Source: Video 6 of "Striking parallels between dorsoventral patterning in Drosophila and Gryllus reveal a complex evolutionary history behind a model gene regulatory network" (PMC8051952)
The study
The authors knock down components of the Toll and BMP signalling pathways in Gryllus by parental RNAi (dsRNA injected into adult females, whose eggs are then studied; water injection is the control) and ask what each pathway does in setting up the dorsoventral axis of the embryo.

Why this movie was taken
It follows later development, from egg stage 8 onwards, in one control egg (top, labelled control) and one egg with the receptor gene Gb-Toll1 knocked down (bottom, labelled Gb-Toll RNAi). The images are greyscale and look like transmitted light; no fluorescent marker is mentioned for this movie. The pointed end of a Gryllus egg is anterior, here on the left. Each egg holds an embryo, yolk and an extraembryonic layer, the serosa. Live imaging in this study was done under oil at 25–27°C. The printed clock runs from 0 h to 146 h, roughly 0.5 h per distinct frame (estimated from the frame count). No scale bar is visible in the first or last frame.

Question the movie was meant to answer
How do the embryo, yolk and serosa change over later development in a control egg and in a Gb-Toll1 RNAi egg, and do the two differ?

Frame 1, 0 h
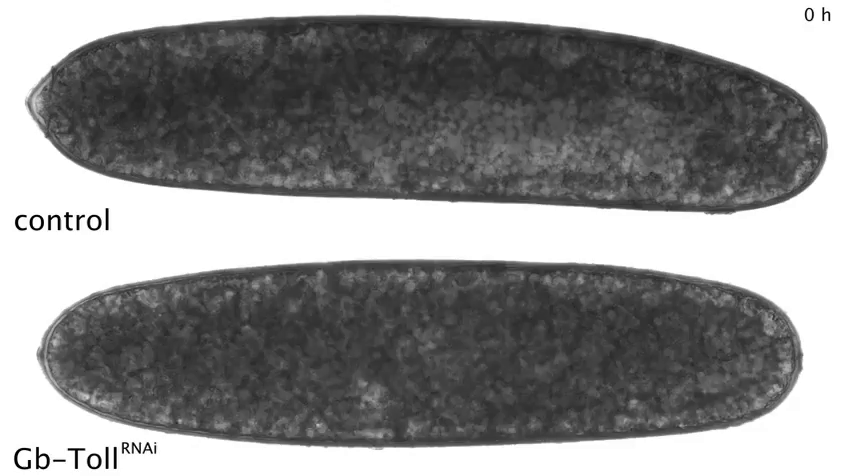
A cricket egg at stage 8 is a yolk store enclosed by its shell and, just beneath, the serosa, a thin extraembryonic epithelium. In normal *Gryllus* development, the embryo has by now sunk into the yolk, where its germ band lengthens and segments. Later, at katatrepsis, the serosa contracts and helps bring the embryo back to the surface, after which the flanks grow around the remaining yolk and close dorsally.

Toll signalling acts much earlier. In other insects, Toll activation on the ventral side sends the NF-κB factor Dorsal into nuclei, helping specify ventral fates, while BMP promotes dorsal ones. Parental RNAi depletes Gb-Toll1 from the start, so this movie tests the late consequences: whether an embryo with disturbed axial patterning can still build its body, interact with its serosa and take in yolk.

At 0 h, coarse, light-scattering yolk fills both eggs and hides most internal anatomy. The control yolk is unevenly distributed, with a paler region along one flank from mid-egg towards the posterior, possibly reflecting the submerged embryo or simply thinner yolk. The knockdown yolk looks more uniform. Neither embryo nor serosal cells can be resolved, so a defect cannot yet be claimed; movement and yolk redistribution will be more informative.

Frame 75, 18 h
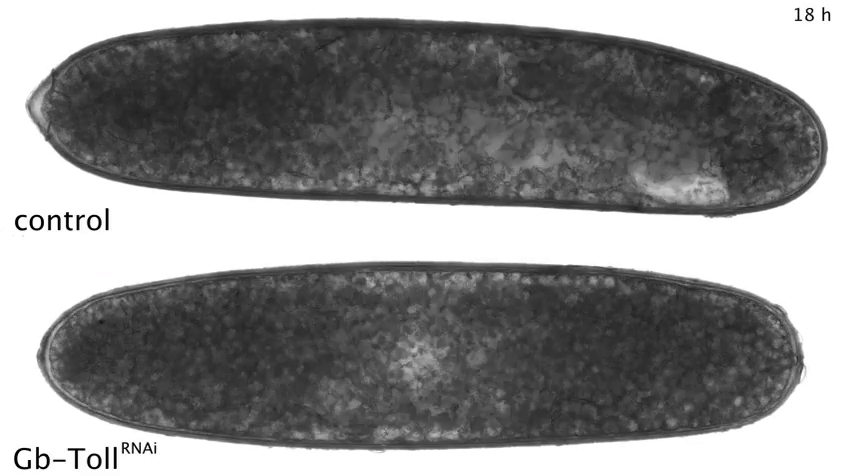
The control embryo is probably growing and thickening within the yolk, displacing light-scattering material. A small clearing appears near the posterior end by about 6 h and enlarges steadily into a bright, sharp-edged pocket by 18 h, while fine clefts and boundaries emerge in the yolk mass. Before katatrepsis, a *Gryllus* embryo normally lies with its head toward the posterior pole, so the pocket may be head tissue or the fluid-filled amniotic cavity around it; local yolk loss could look similar.

The knockdown egg also reorganises, but differently. From about 3 h a patch at mid-egg gradually clears, the yolk toward both ends becomes relatively darker, and an off-centre pale patch present at the start fades. This could reflect an abnormally shaped, dorsalised embryo inside, or yolk simply being redistributed; no body form is visible to decide. No comparable posterior pocket forms. Neither egg shows yolk being pulled away by a contracting serosa, so katatrepsis has not visibly begun.

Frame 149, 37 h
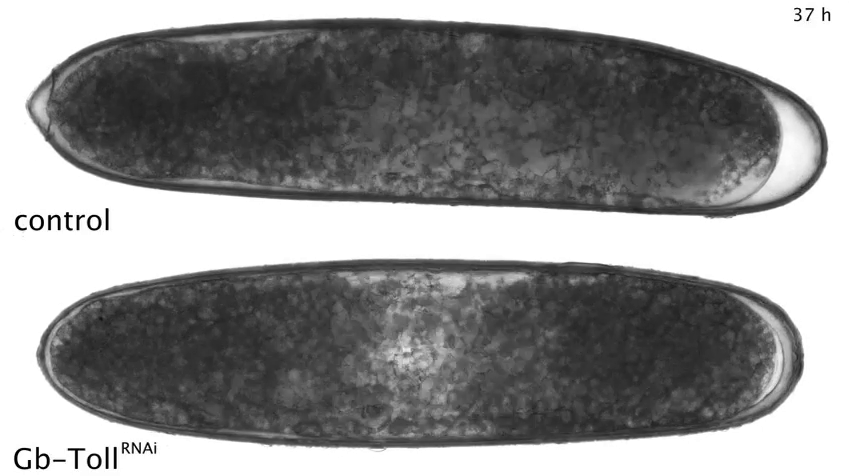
The serosa appears to be drawing the yolk away from the posterior shell. In the control a thin, clear crescent opens at the posterior pole at about 22 h and widens almost steadily, to about 4% of egg length by 37 h. Its inner edge is smooth and continuous, as expected of an intact, taut serosa with fluid outside it. From about 27 h clear slits also open along the anterior flanks, first on one side and then on both, while the yolk keeps its hold at the anterior pole. Contraction or yolk shrinkage through water loss could each do this. No body emerges, so this looks like preparation for katatrepsis rather than embryo turning. The earlier pale pocket stays inside the boundary, then flattens and spreads toward the pole, which fits head or amniotic cavity moving up against the serosa.

The knockdown serosa retracts too, but later and less: a sliver opens along one posterior flank by about 29-31 h, reaches the pole at about 34-36 h and is still thin at 37 h. Serosal retraction therefore seems not to require Toll-dependent patterning, although one egg cannot establish a delay. Its mid-egg clearing meanwhile broadens into a band across the egg, suggesting yolk displaced or used there, with still no recognisable embryo.

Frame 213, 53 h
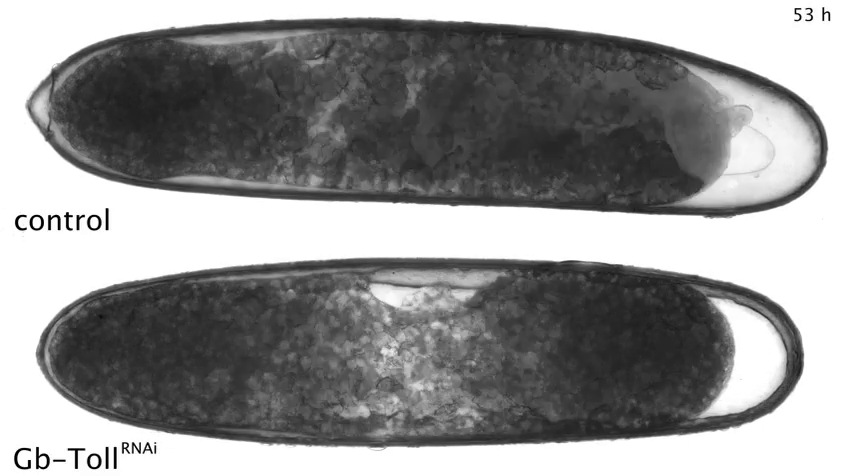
The control embryo appears to be starting katatrepsis. From 40 to 48 h yolk draws back from the smooth posterior membrane, leaving a thin clear dome, and a homogeneous, yolk-free mass, probably the head, comes up behind it. From about 44 h a second fine fold lies inside the dome, perhaps amnion meeting serosa, and by 48-50 h a small part bulges beyond it. The dome is still intact at 52 h but gone half an hour later, leaving the mass exposed behind a loose, thin-walled loop and a rounded lobe, which may be retracting membranes or appendages. In normal katatrepsis these membranes fuse and rupture near the head, and the contracting serosa then helps pull the embryo out. So sudden a loss, after about 30 h of retraction, fits rupture, although the tear itself is not resolved. The slits beside the anterior yolk also widen, consistent with a contracting sac.

The knockdown yolk also retracts steadily, opening a wide posterior gap, so Toll-dependent patterning seems dispensable for shrinkage of the serosa-yolk mass. Its edge stays smooth and yolk-filled, with no head emerging. A lateral mid-egg pocket instead opens and closes irregularly, large near 39, 45 and 53 h and small between, suggesting yolk shifting around a misplaced fluid space or local contractions.

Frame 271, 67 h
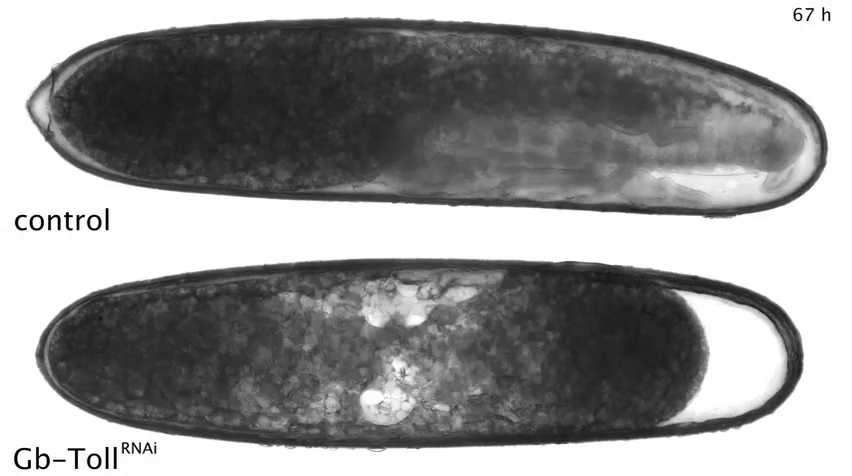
The control embryo has completed most of katatrepsis, and quickly. Just after 53 h finger-like parts, probably appendages, spill into the posterior space, and by 55 h embryo and yolk fill it to the pole, too abruptly for growth, so the body was probably pulled out and turned by the contracting serosa. The slits beside the anterior yolk close over the same hours, as if yolk were packed forward while the body took its place. From 55 h the layout holds: dense yolk keeps the anterior half and a paler embryo lies along one flank of the posterior half, with its tail tip apparently curled at the posterior pole. The head should now face forward near mid-egg. Slower change follows: by 67 h segmental blocks and folded, leg-like appendages sharpen, and yolk remains along the opposite, presumably dorsal, side awaiting closure.

The knockdown embryo shows no such turning. Its smooth yolk front retreats only slowly, while the mid-egg pocket breaks up and a second, just visible on the opposite flank at 52-55 h, enlarges from about 58 h. Paired pockets could be a ring-like space around a radially symmetric, dorsalised embryo, or merely local yolk breakdown. Shrinkage therefore continues without katatrepsis. In the beetle Tribolium the serosa supplies the force but correct amnion rupture directs withdrawal (PMC4786423), so a missing or misplaced amnion might explain this, though none can be seen.

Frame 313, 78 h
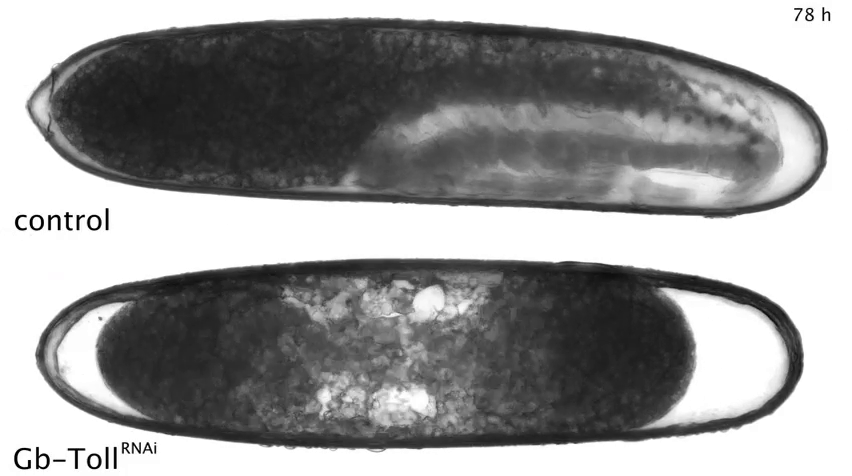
The knockdown serosa now appears to let go of the anterior pole. Clear slivers open along the anterior flanks from about 73 h, then between 76 and 78 h the yolk abruptly pulls back into a smooth, darker dome. Because the posterior front keeps retreating slightly, the whole mass has shortened rather than slid along the egg. The speed suggests stored tension released when an attachment failed, probably between serosa and egg covering; water loss alone should act more gradually. Contraction thus seems to compact the yolk from both ends without turning an embryo. The clearings shift but persist on both flanks, compatible with an encircling band, although no body is identifiable.

The control embryo changes gradually. Its segmental blocks sharpen, and a pale, scalloped band spreads between them and the dorsal yolk, probably the flanks growing upward. Regular dark spots along the posterior dorsal flank may be yolk caught between segments. The tail draws away from the posterior shell, while most yolk remains anterior, so dorsal closure is still incomplete.

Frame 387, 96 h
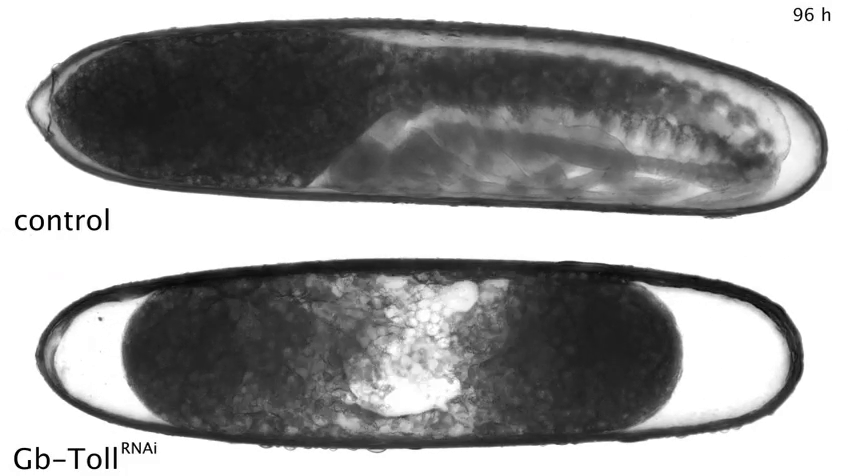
The control embryo is lengthening and enclosing its yolk. The sharp oblique boundary between presumed head and anterior yolk creeps forward along the ventral side, while folded, leg-like appendages fill much of the clear space beneath the body. Posteriorly, the dorsal yolk takes on a scalloped, segmentally repeated outline with a dark fringe, as though body segments are moulding it. A pale dorsal gap spreads forward to mid-egg by 93–96 h. This fits advancing flanks and continued serosal withdrawal, but the closing epithelium is not resolved. The anterior yolk mass remains unenclosed.

In the knockdown, both yolk fronts now converge slowly and steadily, the anterior one faster, consistent with continued contraction after the abrupt release, though water loss could contribute. The mid-egg pockets swell and shrink separately, then join by 96 h through a band of clear, rounded vesicles with a curved margin. That supports a connected fluid space or tissue encircling the yolk, but local yolk breakdown would also fit; no segments or appendages are visible.

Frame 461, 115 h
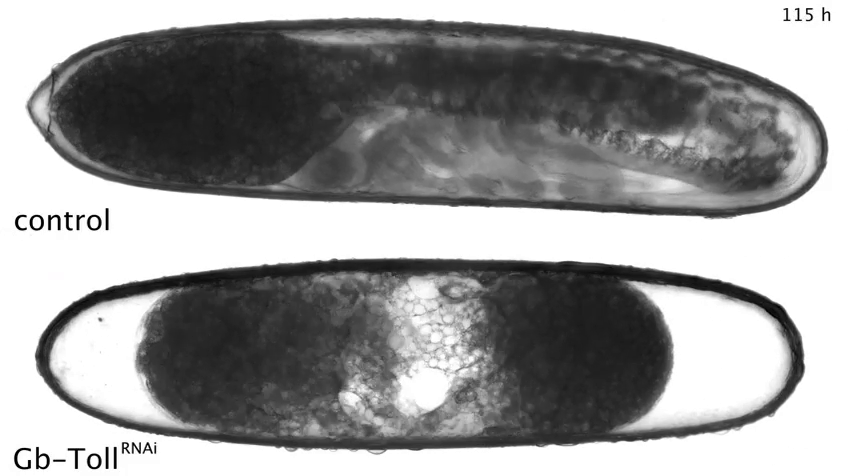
The control embryo is sorting its abdominal contents into organs and has begun to move. From about 98 to 111 h head and trunk repeatedly shift forward and back along the egg, by up to about 0.7% of its length between half-hour frames, while the shell stays still; before and after, the body only drifts. These reversals are probably early muscle contractions, though a pulsing yolk sac could also rock the body. Until about 103 h yolk fills the abdomen up to its scalloped dorsal edge. By 105 h a central yolk column has separated from a dorsal row of segmental lobes, and by 115 h it has a blunt, rounded posterior end. This fits yolk becoming enclosed in the forming midgut, while the paler tissue behind it may be hindgut. A clear space opens below the column, leaving rounded, granular clusters one after another; these are probably fat body, so the earlier dark fringe was perhaps not simply moulded yolk. The abdomen also fills out toward the shell, suggesting that its dorsal side has closed. The head and dorsal gap creep forward, but anterior yolk remains outside.

The knockdown yolk compacts further from both ends, and shallow dents appear in its anterior front from about 109 h. Its mid-egg band narrows into a foam of rounded clear compartments, with one large cavity near a flank by about 111-113 h, compatible with vacuolated tissue or yolk breakdown. No comparable organs or segments appear, so yolk is being rearranged without a recognisable body plan.

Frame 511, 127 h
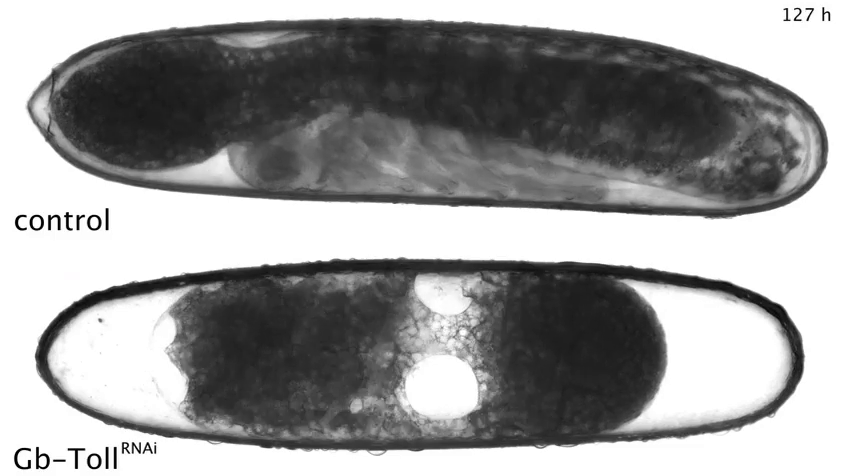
The control embryo is now taking its outside yolk into the body. The anterior yolk mass shrinks steadily while the abdominal yolk column darkens, thickens and extends backward, refilling much of the clear space below it. The two remain joined by a dorsal neck of yolk behind the head, so transfer through it is more likely than local consumption. The contracting serosa probably squeezes the yolk inward while the embryo grows around it, yet the sac still reaches the anterior pole. The head, with a dark oval that is probably the eye, moves forward; from about 117 h a fluid-filled cleft widens between it and the rounding yolk sac. The dorsal gap advances too.

The knockdown has no body to receive its yolk. The shallow dents already in its anterior front at 115 h deepen from 117 h into clear bays beneath a thin curved membrane. The membrane shifts little while the yolk behind it pulls back, suggesting yolk withdrawing locally from serosa or fluid vacuoles forming there. The posterior front barely moves. At mid-egg, two large round cavities on opposite flanks grow, probably by vesicle fusion. That favours separate fluid vacuoles over an organised encircling tissue.

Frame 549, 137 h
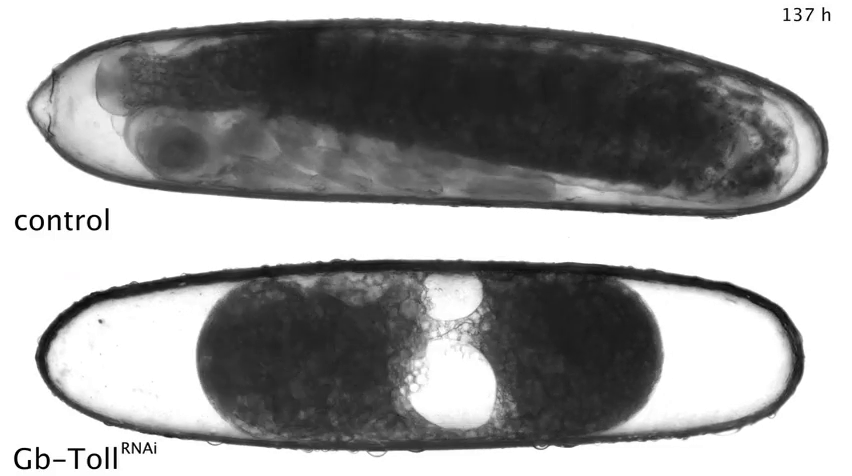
The control serosa appears to be condensing as it drives the last outside yolk into the body. The anterior yolk sac narrows throughout but keeps its hold on the anterior pole until about 132-133 h. It then lets go and draws back by about 8% of egg length in some four hours, while a pale, yolk-free rim thickens over its front and becomes a blunt cap by 137 h. In many insects the serosa ends as a dorsal organ that sinks into the yolk (PMC4786423), and this cap is probably the start of that stage. The head advances beneath it, and the presumed eye becomes larger and more distinct. The abdomen has moved slightly off the posterior shell.

The knockdown's anterior bays merge by 128 h into one fluid lens under a smooth, taut membrane, probably the serosa. At about 129 h this membrane jumps back by about 4% of egg length within an hour, carrying the yolk behind it, which again looks like released tension. It then stays put while yolk refills the lens, so the fluid was probably redistributed within the mass. A smaller retreat at 136-137 h leaves the lens gone. No comparable cap forms: this serosa still spans the yolk, with no flanks to replace it. The mid-egg cavities persist.

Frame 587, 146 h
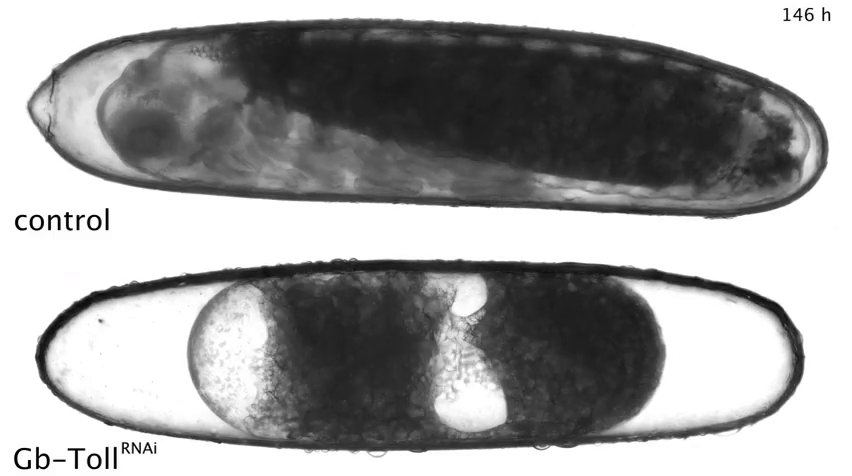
The control embryo has drawn in the last of its outside yolk and now has a continuous body outline. The anterior yolk sac and its blunt cap are still present at 138 h but collapse by about 140 h, and the head then rounds forward into the vacated space. Yolk now ends behind the head, and its slower withdrawal leaves pale tissue there. This fits dorsal closure finishing as the condensed serosa sinks inward, though its breakdown is not seen. A small honeycomb-like patch behind the head could be its remnant. The abdomen extends back toward the posterior shell, and segmental pale patches sharpen along its dorsal side.

The knockdown forms another fluid space beneath its anterior membrane. Clearing starts at 138 h and widens steadily into a speckled cap, while the membrane bulges slightly forward and the larger mid-egg cavity shrinks. Fluid may therefore be shifting from one space to the other within the yolk mass, though no flow between them is seen. The membrane, probably serosa, still encloses yolk, with no recognisable body to take it in.

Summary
A cricket embryo develops within its yolk, then relies on the serosa to bring it out and on its own flanks to enclose the remaining yolk. In the control, the serosa-yolk mass left the posterior shell from about 22 h. Its smooth posterior membrane was lost within half an hour at 52-53 h, exposing a probable head, and the embryo turned by 55 h. Segments and appendages then sharpened. The body rocked to and fro at 98-111 h, probably early muscle activity, and from about 105 h abdominal yolk gathered into a column, probably in the forming midgut. The outside yolk sac left the anterior pole at about 133 h and collapsed by about 140 h beneath a cap that was probably condensed serosa, leaving a continuous body outline by 146 h.

In the Gb-Toll1 knockdown, yolk also withdrew posteriorly, from about 31 h, and abruptly from the anterior pole at about 77 h. This fits serosal contraction, although water loss could contribute. Mid-egg clearings became large cavities, and fluid spaces formed repeatedly beneath the anterior membrane (about 113-146 h).  No recognisable embryo emerged or took in the yolk.

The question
The two eggs differ clearly. The control embryo turns, moves forward and takes its yolk inside (53, 78, 127 and 146 h). In the knockdown, yolk retreats from both poles, but no turning, segments, appendages or closure appear; a smooth membrane, probably serosa, still encloses the yolk at 146 h. Retraction thus appears not to need a normally patterned embryo. The study's film of a Gb-tkv knockdown agrees: its posterior retraction also ran for about 30 h before the malformed embryo was released. Malformation alone therefore need not prevent release, which the Gb-Toll1 egg never achieves. In the beetle Tribolium the serosa supplies the force while correct amnion rupture directs withdrawal (PMC4786423), so a missing or misplaced amnion is one possible reason.

The answer is clear for gross outcome but partial for mechanism. With one egg per condition and no tissue marker, the movie cannot show whether the knockdown embryo is dorsalised, hidden or dead, or whether serosal identity, force or attachment has changed.

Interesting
1. The knockdown's anterior yolk front releases abruptly at about 77 h, and its membrane jumps back again at 129 h. The control sac lets go of the same pole only at about 133 h, with most yolk already inside the body. The serosa may be anchored there, and the knockdown may overload the anchor because no embryo turned to share the tension. Moderately sure of stored tension; unsure of the anchor. Test: image labelled serosal membranes and actomyosin in more eggs, cut the serosa by laser, and deplete integrins.

2. The knockdown's clearing forms at mid-egg, whereas the control's early pocket is posterior. In the study's earlier-stage film, all three Gb-Toll1 rudiments gathered at the posterior pole, sank and moved forward, ending roughly 27-62% of the way from the anterior end, so a misplaced embryo at mid-egg is plausible. In the bug Oncopeltus, Toll1 knockdown gives tube-like dorsalised embryos without limb buds (PMC4423117). Degenerating tissue and yolk would also fit. Sure of the clearing, unsure of its identity. Test: fixed series with nuclear stain, sections, dorsoventral markers and cell-death staining.

3. Fluid gathers beneath the knockdown's anterior membrane, disappears by 137 h and returns from 138 h. Yolk refilled the first space while the membrane stood still, which favours fluid moving within the mass. A living serosa may still pump it, or it may shift passively through decaying yolk. Sure of the recurrence, unsure of the cause. Test: inject fluorescent dextran, inhibit ion pumps and assay serosal viability.

